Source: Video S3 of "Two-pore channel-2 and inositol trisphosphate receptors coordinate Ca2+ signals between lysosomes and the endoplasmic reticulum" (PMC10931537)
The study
The authors ask whether and how calcium release from lysosomes, through the channel TPC2, and from the endoplasmic reticulum, through IP3 receptors, are related in cultured human cells.

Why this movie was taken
It appears to be the recording with caged IP3 alone. HEK-293 cells were loaded with the calcium dye Cal520 (green, brighter when cytosolic calcium rises), caged IP3 (0.5 µM) and the slow calcium buffer EGTA. A 1 s flash from a 405 nm laser releases active IP3; its time in the movie is not stated. TIRF microscopy images only about 140 nm next to the coverslip. Single panel; acquired at about 50 frames per second; the printed clock runs from 0 to 31 s. Many movie frames are duplicates. Scale bar 10 µm.

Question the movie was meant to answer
Does cytosolic calcium near the coverslip change after IP3 is released, and if so where, when and how far?

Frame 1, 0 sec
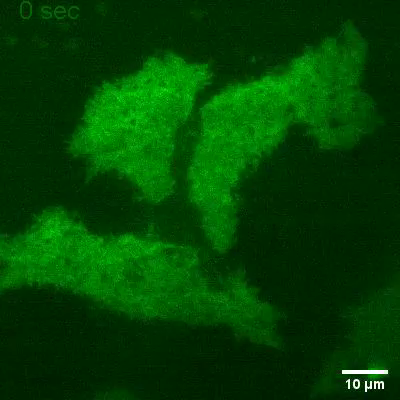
These HEK-293 cells keep cytosolic calcium low by pumping it into the endoplasmic reticulum (ER) and out across the plasma membrane. The ER returns calcium through IP3 receptors, which sit in clusters and need both IP3 and calcium to open. From other work, calcium from one open channel can recruit its neighbours, giving a brief local puff, and puffs can ignite a wave across the cell. EGTA is too slow to stop channels within a cluster from exciting each other, but it intercepts calcium diffusing between clusters, so puffs tend to stay separate. Lysosomes hold a second store, released through TPC2, and the study asks how the two are linked. Here the flash should supply IP3 directly, bypassing surface receptors.

For now the cells appear to be at rest. Cal520 is fairly even across each spread footprint, with no clear puff in the main cells. Its baseline glow shows where dye-filled cytosol lies near the coverslip, so brightness differences between cells may reflect adhesion or dye loading as much as calcium. Small dim patches are probably organelles excluding dye or membrane lifted from the glass. One bright spot in a faint neighbouring cell could be local release or trapped dye; a single frame cannot tell.

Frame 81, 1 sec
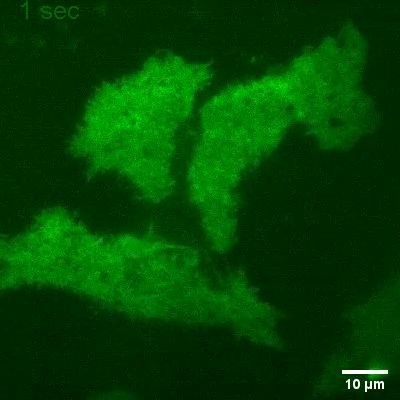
The cells remain largely at rest, with calcium pumps presumably still matching leak from the stores and across the plasma membrane. Over about 1.6 s, Cal520 shows no spot that flashes and fades as a puff would. Puffs in HEK cells typically last only tens of milliseconds at half height (PMC6127726), so the absence applies to events long enough to sample. Either the flash has not yet come or any IP3 released has not yet opened a cluster; the frames cannot separate these.

One place is less steady. Near the outer margin, where the elongated cell meets a dimmer lobe beyond it, Cal520 has risen slowly by about 10-14% over a patch a few micrometres wide and is still raised. That is slow and weak for a puff. A spontaneous trickle of release is possible, as is membrane settling closer to the glass.

The bright spot in the faint neighbouring cell stays put, which favours trapped dye or a stable dye-rich structure. The small dim patches persist too, including a pair of dye-poor spots in the broad cell, as expected for dye-excluding organelles or gaps in adhesion.

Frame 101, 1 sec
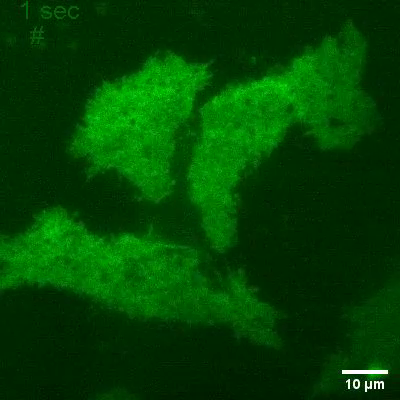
IP3 release is probably just beginning: a "#" mark has appeared under the clock, most likely flagging the 405 nm flash, although the movie does not define it. If so, the quiet so far was a pre-flash baseline of about 2 s, with IP3 receptors closed for lack of IP3 rather than failing to respond to it.

Calcium itself has not yet clearly changed. Cal520 stays at its resting level in the main cells, and no new spot rises above the flicker as the mark appears. The slow, faint patch at the junction of the elongated cell and the dimmer lobe is sinking back, having lasted roughly half a second without spreading. If it was calcium, it came before the mark and so was not caused by it.

A lag is expected, because IP3 has to build up and a cluster fires only once a first channel has bound IP3 and calcium and opened by chance. This frame therefore says nothing yet about how strongly the cells respond.

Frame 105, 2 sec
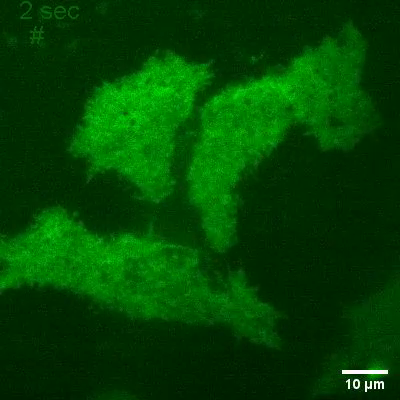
The long cell has probably begun the first local calcium release since the "#" mark appeared. About a tenth of a second after the mark came up, Cal520 is rising by some 20% or more at this cell's lower margin, just where the cell runs out of view. If the mark is the flash, so short a delay fits a cluster whose first channel bound the new IP3 and recruited its neighbours. The field edge cuts through the site, so its full size cannot be judged, and a single opening unrelated to the flash is possible.

Cal520 stays near rest in the broad and elongated cells, with no front spreading across any footprint. A small brighter patch in the narrow lower part of the elongated cell was there before the mark and has not changed, so it reflects dye or adhesion rather than release.

The broad cell's paired dye-poor spots are also unchanged from the start, consistent with organelles resting near the coverslip, possibly lysosomes, though nothing here labels them.

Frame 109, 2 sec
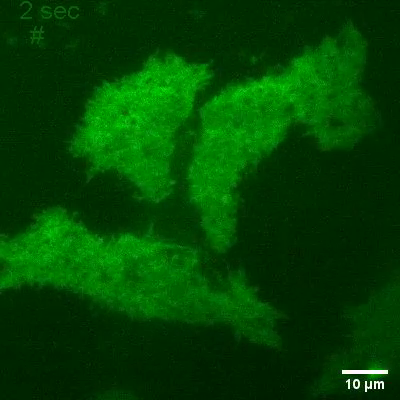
The long cell's local release near the field edge is already dying away. Cal520 there peaked at about 29% above rest roughly 0.1 s after the mark appeared and has fallen to about 16%, without lighting up the rest of the cell. A fast rise and a fade in place fit a puff from one IP3 receptor cluster, with the ER feeding it lying close enough to the plasma membrane for this thin layer to catch it. Because the field edge hides part of the site, the call stays tentative.

The elongated and broad cells show no release above the flicker. The compact brighter patch in the narrow lower part of the elongated cell is only a few percent above its own earlier level, within noise, so it is not a puff.

The calcium has not spread far from the active site, as expected if EGTA captures it before it reaches other clusters. The paired dye-poor spots in the broad cell persist.

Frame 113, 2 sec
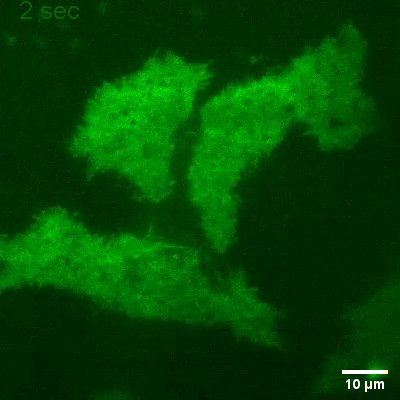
The long cell's local release has nearly ended without igniting its surroundings. Cal520 at the field-edge site is down to about 10% above rest, some 0.15 s after its peak began. IP3 receptor clusters probably stop through chance closure, calcium's own inhibition of the channels and loss of bound IP3; calcium then diffuses away and is captured by EGTA.

The "#" has also gone after only about 0.2 s. That is shorter than the stated 1 s flash, so it may flag just the flash's start, or a stretch of recording may be missing. The timing of IP3 production is therefore uncertain, but IP3 already freed can keep sensitising receptors until the cell degrades it.

Cal520 has brightened by about 6-7% in all the main cells at the same instant. Calcium rising in separate cells in perfect step is unlikely, so a brief change in illumination, perhaps tied to the flash, explains this better than release.

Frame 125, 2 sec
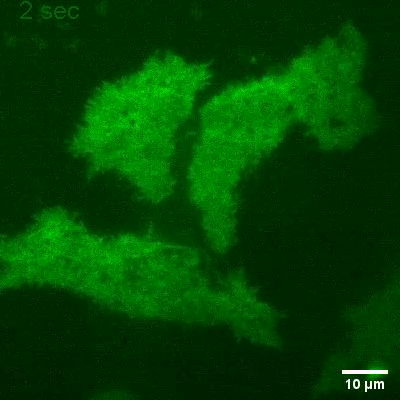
The cells are in a short quiet stretch after the mark, with the long cell's site back at rest and no IP3 receptor cluster clearly releasing calcium in the main cells. Cal520 in all of them jumps up and down together by a few percent before settling close to its starting level. Such lockstep changes across separate cells point to the light rather than to calcium.

The dimmer lobe beyond the elongated cell shows a faint new patch, about 15% above rest, at the end of this interval. It could be a weak local release, but the signal there is low and a single moment cannot settle it.

Silence this brief does not mean the IP3 has gone. Puffs start at random and a cluster that has just fired needs time to recover, so the IP3 level may be enough to sensitise receptors but too low to make openings frequent. Release deeper in the cell would be missed here. The paired dye-poor spots in the broad cell hold their places, as expected for organelles lingering near the membrane.

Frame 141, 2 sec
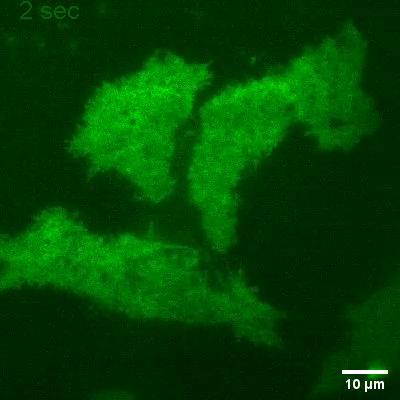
The dimmer lobe beyond the elongated cell has probably released a little calcium. Its faint patch faded within about 0.1 s of appearing, as a puff would, and a second, broader patch elsewhere in the lobe is now brightening slowly. Both are weak, about 15% or less, in a poorly lit region, so they stay tentative. The main cells show no local release.

Cal520 is also edging up by about 3-4% over all the main cells together. This could be a small general rise in calcium after the probable flash. However, bands of uneven brightness cross all the cells at the same time, so shifting TIRF illumination is the more likely cause, and the frames cannot separate the two.

No front crosses a footprint, which suggests that pumps and EGTA are keeping pace with whatever the ER leaks, although release deeper in the cells would go unseen. Both dye-poor spots in the broad cell stay in place.

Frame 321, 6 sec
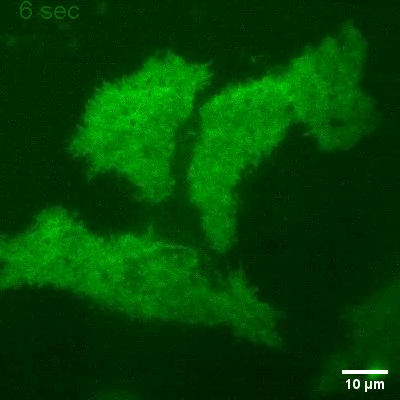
The cells now release calcium in scattered puffs over the roughly four seconds after the probable flash. The long cell flares about 40-50% above rest near its lower margin at 4.3 s, for about 0.1 s, and briefly in its central part at 5.0 s. The elongated cell flickers in its middle at 4.4 s. It then fires a stronger puff on the concave side of its bend from about 5.0 to 5.2 s, about 42% above rest and 3 µm across. Its abrupt rise, plateau of about a quarter-second and fade in place fit one IP3 receptor cluster opening and shutting.

The junction with the dimmer lobe also brightens by about 20% at 4.7 s, at the same place as the slow patch before the mark. That spot may hold a cluster that can open spontaneously.

None of these events spreads, so EGTA and diffusion are probably keeping clusters from exciting each other. The slight brightening shared by all cells peaks near 3 s, then declines; light or a small calcium rise could explain it. The broad cell shows no strong puff and its dye-poor spots stay in place.

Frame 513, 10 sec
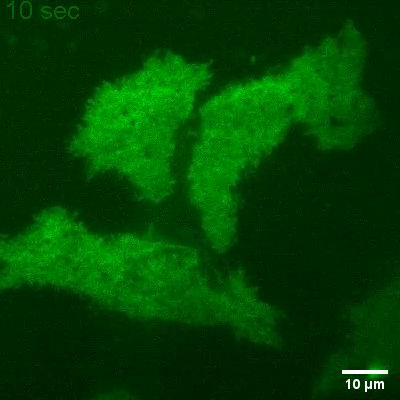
The cells pass through a sparse stretch, with little visible release between about 6 and 10 s. Only two fleeting, weak rises stand out, at about 8.5 s in the lower part of the broad cell and at 8.6 s in the centre of the long cell, each about 20-24% above rest and seen at essentially one moment. They fit small puffs from single clusters. The elongated cell's earlier sites stay quiet.

The faint brightening shared by all cells has drained away, so that Cal520 is back near its level before the mark. It falls in every cell together, so it does not mark a calcium change in the elongated cell alone.

Few openings could mean a low IP3 level. Natural IP3 is broken down or phosphorylated within seconds, but the caged compound widely used in HEK cells releases an analogue that is degraded slowly (PMC6127726). If it was used here, the messenger should still be present and later firing would be expected. Both dye-poor spots in the broad cell stay in place, with no calcium rise beside them.

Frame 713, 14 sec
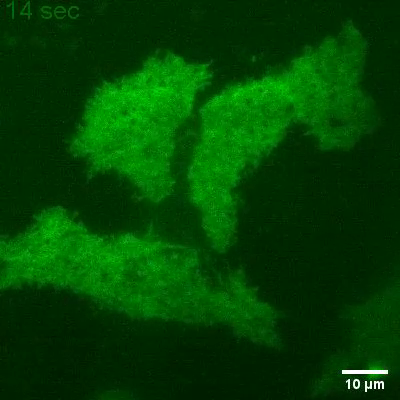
The cells resume firing after more than four seconds with hardly a visible event. The long cell puffs near the field edge at 13.1 s, about 30% above rest and 4 µm across, and again in its middle at 13.7 s. The elongated cell puffs at 13.4 s on the concave side of its bend, about 5 µm from the cluster that fired at 5 s, so a second cluster probably lies there. Each lasts for a single sampled moment, roughly 0.1 s or less, and none spreads.

The broad cell shows a weaker flash, about 20% above rest, at 14.0 s beside its more distinct dye-poor spot. It is small and brief, so it remains a candidate, but it puts possible release within about 2 µm of that structure.

Release some 12 s after the probable flash means that IP3 receptors are still being opened, by lingering IP3 or by chance. Cells that go silent and then fire again fit random openings at a low level of stimulation rather than a response that simply decays.

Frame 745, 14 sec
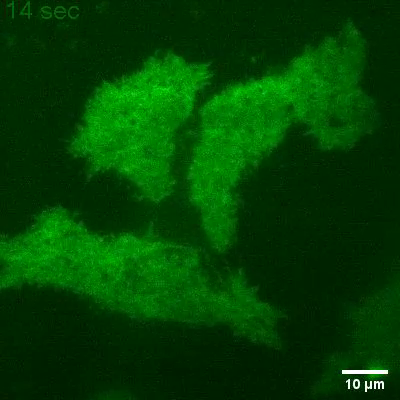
The long cell fires one weak, brief puff in its centre at about 14.6 s, some 20% above rest and gone by the next sampled moment. It lies at the place that flickered at 5.0 s. A return to the same spot is what an immobile IP3 receptor cluster would give, and in other work HEK puffs recur at fixed sites (PMC5702060).

The elongated cell and most of the broad cell stay at resting calcium. At the very end of this stretch Cal520 beside the broad cell's concave lower edge is edging up by about a tenth. That could be the first opening of a few channels there or just noise.

The cell's paired dye-poor spots can both be made out in their places, and Cal520 does not rise around them here.

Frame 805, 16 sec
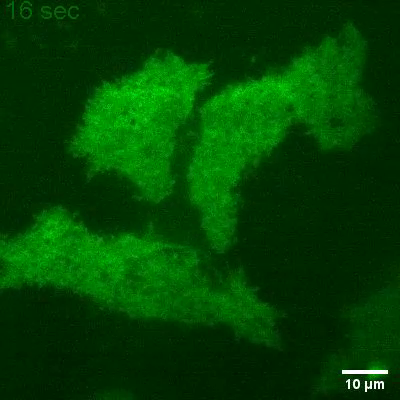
All three main cells fire calcium puffs within about a second, roughly 13-14 s after the presumed flash. The broad cell flares beside its concave lower edge. Cal520 edges up from about 14.9 s, jumps at 15.0 s to a peak of 56% above rest, spans about 3 µm and is gone by 15.3 s. That brevity and confinement fit one IP3 receptor cluster, with diffusion and EGTA clearing the calcium before other clusters are recruited.

The elongated cell flashes near-simultaneously in its narrow lower part at 15.2 s, about 50% above rest for 0.1 s. The long cell flashes in its tail at 15.0 s, in its centre at 15.4 s, where it has fired before, and again in its tail at 16.0 s.

Events in separate cells cannot share calcium, so their near-coincidence is probably chance at a time when many clusters are primed. Enough IP3 probably remains to let clusters fire. Spontaneous openings or lysosomal release through TPC2 cannot be excluded, since neither store is labelled. The broad cell's site lies roughly 10 µm from its dye-poor spots.

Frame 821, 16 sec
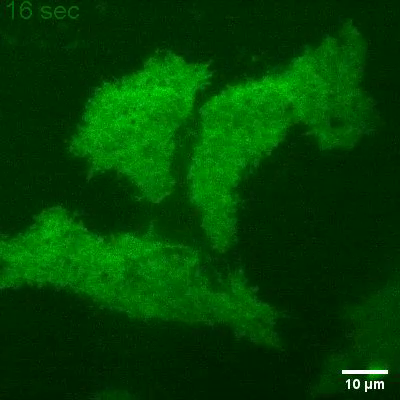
The cells are back at resting calcium after the flurry of puffs around 15-16 s, and no IP3 receptor cluster newly opens near the coverslip over this fraction of a second. The last flash in the long cell's tail has faded. Cal520 stays within its flicker in all three main cells, and none of the sites that have just fired does so again.

The puffs therefore left no lasting calcium rise around them and set off no delayed spread that can be seen here. This fits calcium being diluted and captured by EGTA before it could excite other clusters. The quiet may mean that the clusters are still recovering from calcium's inhibition of their channels, or simply that openings are random. So short a silence cannot separate these. The broad cell's dye-poor spots stay in place, with no Cal520 rise around them.

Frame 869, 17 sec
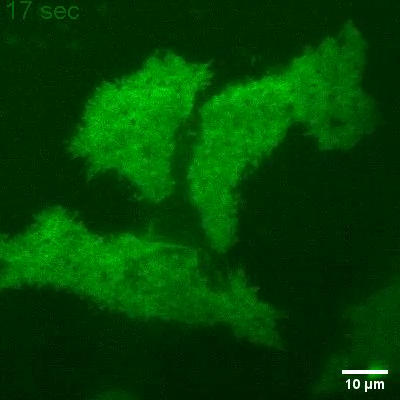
The cells stay at resting calcium for about another second, roughly 15 s after the presumed flash, with no IP3 receptor cluster visibly opening near the coverslip. Cal520 stays within its flicker in every main cell, and none of the earlier puff sites fires again. A puff like those at 15 s would have shown, although a weaker or briefer one could still be missed.

Silence across all three cells straight after a flurry shows that release is intermittent and that each event ends without igniting a visible successor. That fits clusters firing largely independently at a modest IP3 level, with EGTA limiting communication between them. It still cannot show that the flash raised the rate, because the pre-flash baseline lasted only about 2 s. The dye-poor spots in the broad cell persist, with no calcium rise around them.

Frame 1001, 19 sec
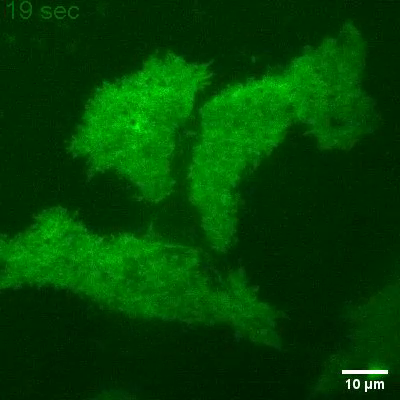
The broad cell fires repeatedly, ending with a strong puff right beside its more distinct dye-poor spot, about 18 s after the presumed flash. At 17.9 s the cluster by its concave edge opens again, about 40% above rest, so the same site has now fired twice. A weaker, wider flash follows near the far edge at 18.6 s. The puff beside the dye-poor spot jumps up at about 19.7 s, holds near 40% above rest for about 0.3 s and is still bright at the end of this interval. It is about 3 µm across and centred some 2 µm from the spot.

The elongated cell also fires twice in its middle, at 19.2 and 19.4 s, at points about 3 µm apart. Two nearby clusters may have opened in succession, with the first perhaps helping the second, or by chance.

The dye-poor spot stays dark while the cytosol around it brightens, as expected for an organelle that excludes dye. If it is a lysosome, the calcium could come from adjoining ER, from TPC2, or from both. Unlabelled stores cannot distinguish these, and a pairing this close may be chance.

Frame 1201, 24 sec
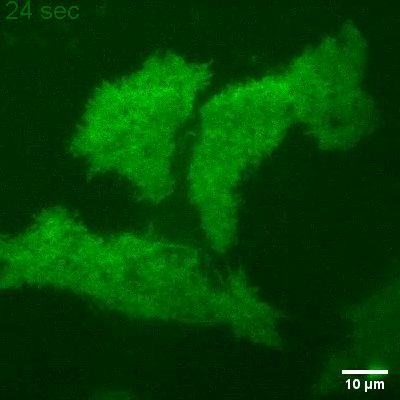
The broad cell's calcium release beside its dye-poor spot shuts off abruptly, from about 40% above rest to under 10% within some 60 ms just after 20.0 s. Channels closing nearly together, through chance, calcium's own inhibition and loss of IP3, would end a puff this way, while diffusion and EGTA clear the calcium. Nothing spreads from it.

The cells then keep firing elsewhere, with about nine further puffs by 24 s. The long cell puffs at the field edge at 20.5 s, where it fired just after the mark, and several times in its centre between 20.6 and 22.3 s. The elongated cell puffs on the edge facing its neighbour at 21.4 s. It then puffs over a wider patch on the concave side of its bend at 22.2 s, perhaps two clusters together. The broad cell's concave-edge site fires a third time, weakly, at 23.5 s. Repeats at fixed places favour immobile clusters.

Both dye-poor spots remain throughout, so the flare beside one was not the organelle leaving and cytosol refilling its place. Their persistence does not show which store released the calcium.

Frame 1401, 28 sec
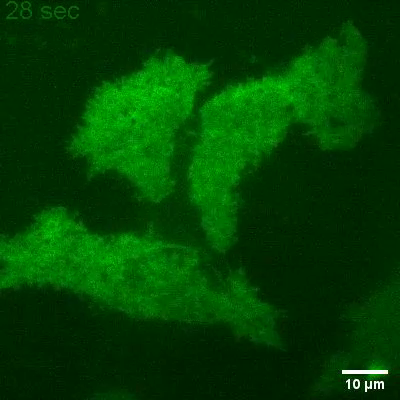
All three main cells are now firing often, with about 15 puffs between 24 and 28 s, many at sites used before. The largest is in the long cell, at its lower margin by the field edge. After a short flash there at 25.7 s, Cal520 leaps at 27.2 s, climbs to about 80% above rest, holds for about half a second, dips, rebounds at 27.8 s and is nearly gone by 28 s. So long and strong an event suggests many channels, or neighbouring clusters firing in turn, yet it still ignites no wave. The field edge hides part of it.

The elongated cell's concave-side cluster fires again at 26.9 s, about 35% above rest for a quarter-second, 22 s after its first puff and at the same place. The long cell also puffs in its centre at 25.6, 26.1 and 26.4 s, and the broad cell weakly at several sites.

Firing has grown more frequent rather than fading, so the stimulus has not visibly run down 25 s after the presumed flash. Long-lived IP3 could explain this, though calcium loading or light exposure might contribute. The broad cell's dye-poor spots keep their places throughout.

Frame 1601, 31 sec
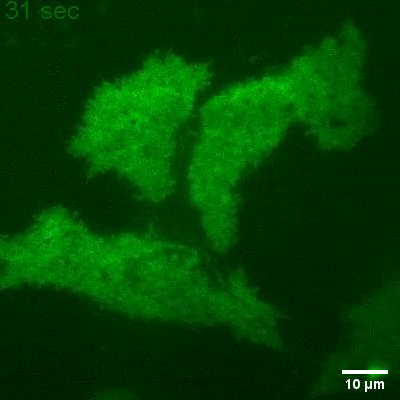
The cells are still releasing calcium in small puffs as the recording ends, about 30 s after the presumed flash. About ten brief flashes, each roughly 20-30% above rest, appear between 28 and 32 s. The elongated cell's lower site fires again at 28.8 s, the broad cell's far-edge site at 29.2 s and the long cell's lower-margin site at 30.5 s, all at places that had fired before. By the last frame Cal520 is near rest in every main cell.

Over the whole movie, calcium near the coverslip rose in dozens of local flashes, mostly 3-4 µm across and a few tenths of a second or less, never as a wave. About 14 sites fired more than once. That fits immobile IP3 receptor clusters opening at random, with EGTA and pumps keeping each event local.

Whether the flash caused them, and whether lysosomes contributed, needs a longer baseline and labelled or blocked stores. The slow, slight overall dimming by the end fits dye bleaching. The broad cell's dye-poor spots remain in place.

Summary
HEK-293 cells keep cytosolic calcium low by pumping it into the ER and out of the cell. IP3 receptor clusters can return ER calcium in brief puffs, and EGTA hinders one cluster from exciting the next. For the first 2 s the cells were near rest, apart from one slow, faint patch where the elongated cell meets a dimmer lobe. A "#" mark lasting about 0.2 s at 2.0 s probably flags the flash. Within 0.1 s the long cell flared by about 29% at the field edge. All three main cells then fired scattered puffs: about 8 from 2 to 12 s, 20 from 12 to 22 s and 30 from 22 to 32 s. Most were 3-4 µm across, 20-55% above rest, and lasted from under 0.1 to 0.4 s. The strongest, at 27.2-28 s in the long cell, reached about 80%. None became a wave. Immobile clusters opening at random would explain this, with diffusion, EGTA and pumps clearing the calcium.

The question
Calcium near the coverslip does rise after the presumed flash, locally and repeatedly, at about 35 sites in all three main cells, without spreading across a cell. The frames at 5, 15, 20, 27 and 27.5 s are the best evidence. The frames reprinted here (0, 2, 10, 17 and 31 s) mostly show the quiet between events. A shared 4-5% brightening near 3 s, with shifting bands, is more likely illumination than calcium. Cause remains open. No clear puff was seen in the 2 s before the mark, but at the early rate fewer than two would be expected. Puffs are very infrequent in unstimulated HEK cells in other work (PMC5702060), which favours the flash. The mark is shorter than the stated 1 s flash. The movie cannot separate ER from lysosomal release, or show whether TPC2 agonist was present.

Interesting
1. A puff at about 19.7-20.0 s, and a weaker one at 14.0 s, arose about 2 µm from a dye-poor spot that stayed put all movie. It could be a lysosome parked beside an IP3 receptor cluster, as lysosomes do in HeLa cells (PMC6302550). Confidence is low: the other broad-cell sites were 4 µm or more from either spot, and with nine sites one pairing this close is plausible by chance. Label lysosomes and ER, compare many puffs with randomised positions, and block TPC2 or IP3 receptors.

2. Puffs became more frequent, not rarer, over 30 s. The caged compound widely used in HEK cells frees an analogue that is degraded slowly (PMC6127726), which could sustain firing if used here; the increase itself is unexplained. The trend is fairly sure in this one field. Compare repeats, long baselines, light without caged IP3, and natural IP3.

3. About 14 sites fired again, some over 20 s later, as at the elongated cell's bend (5 and 27 s). This favours fixed clusters, and in other work only clusters tethered to actin by KRAP are licensed to fire (PMC8302619). Repetition is well supported; KRAP's role here is a guess. Image tagged receptors and KRAP, then deplete KRAP.

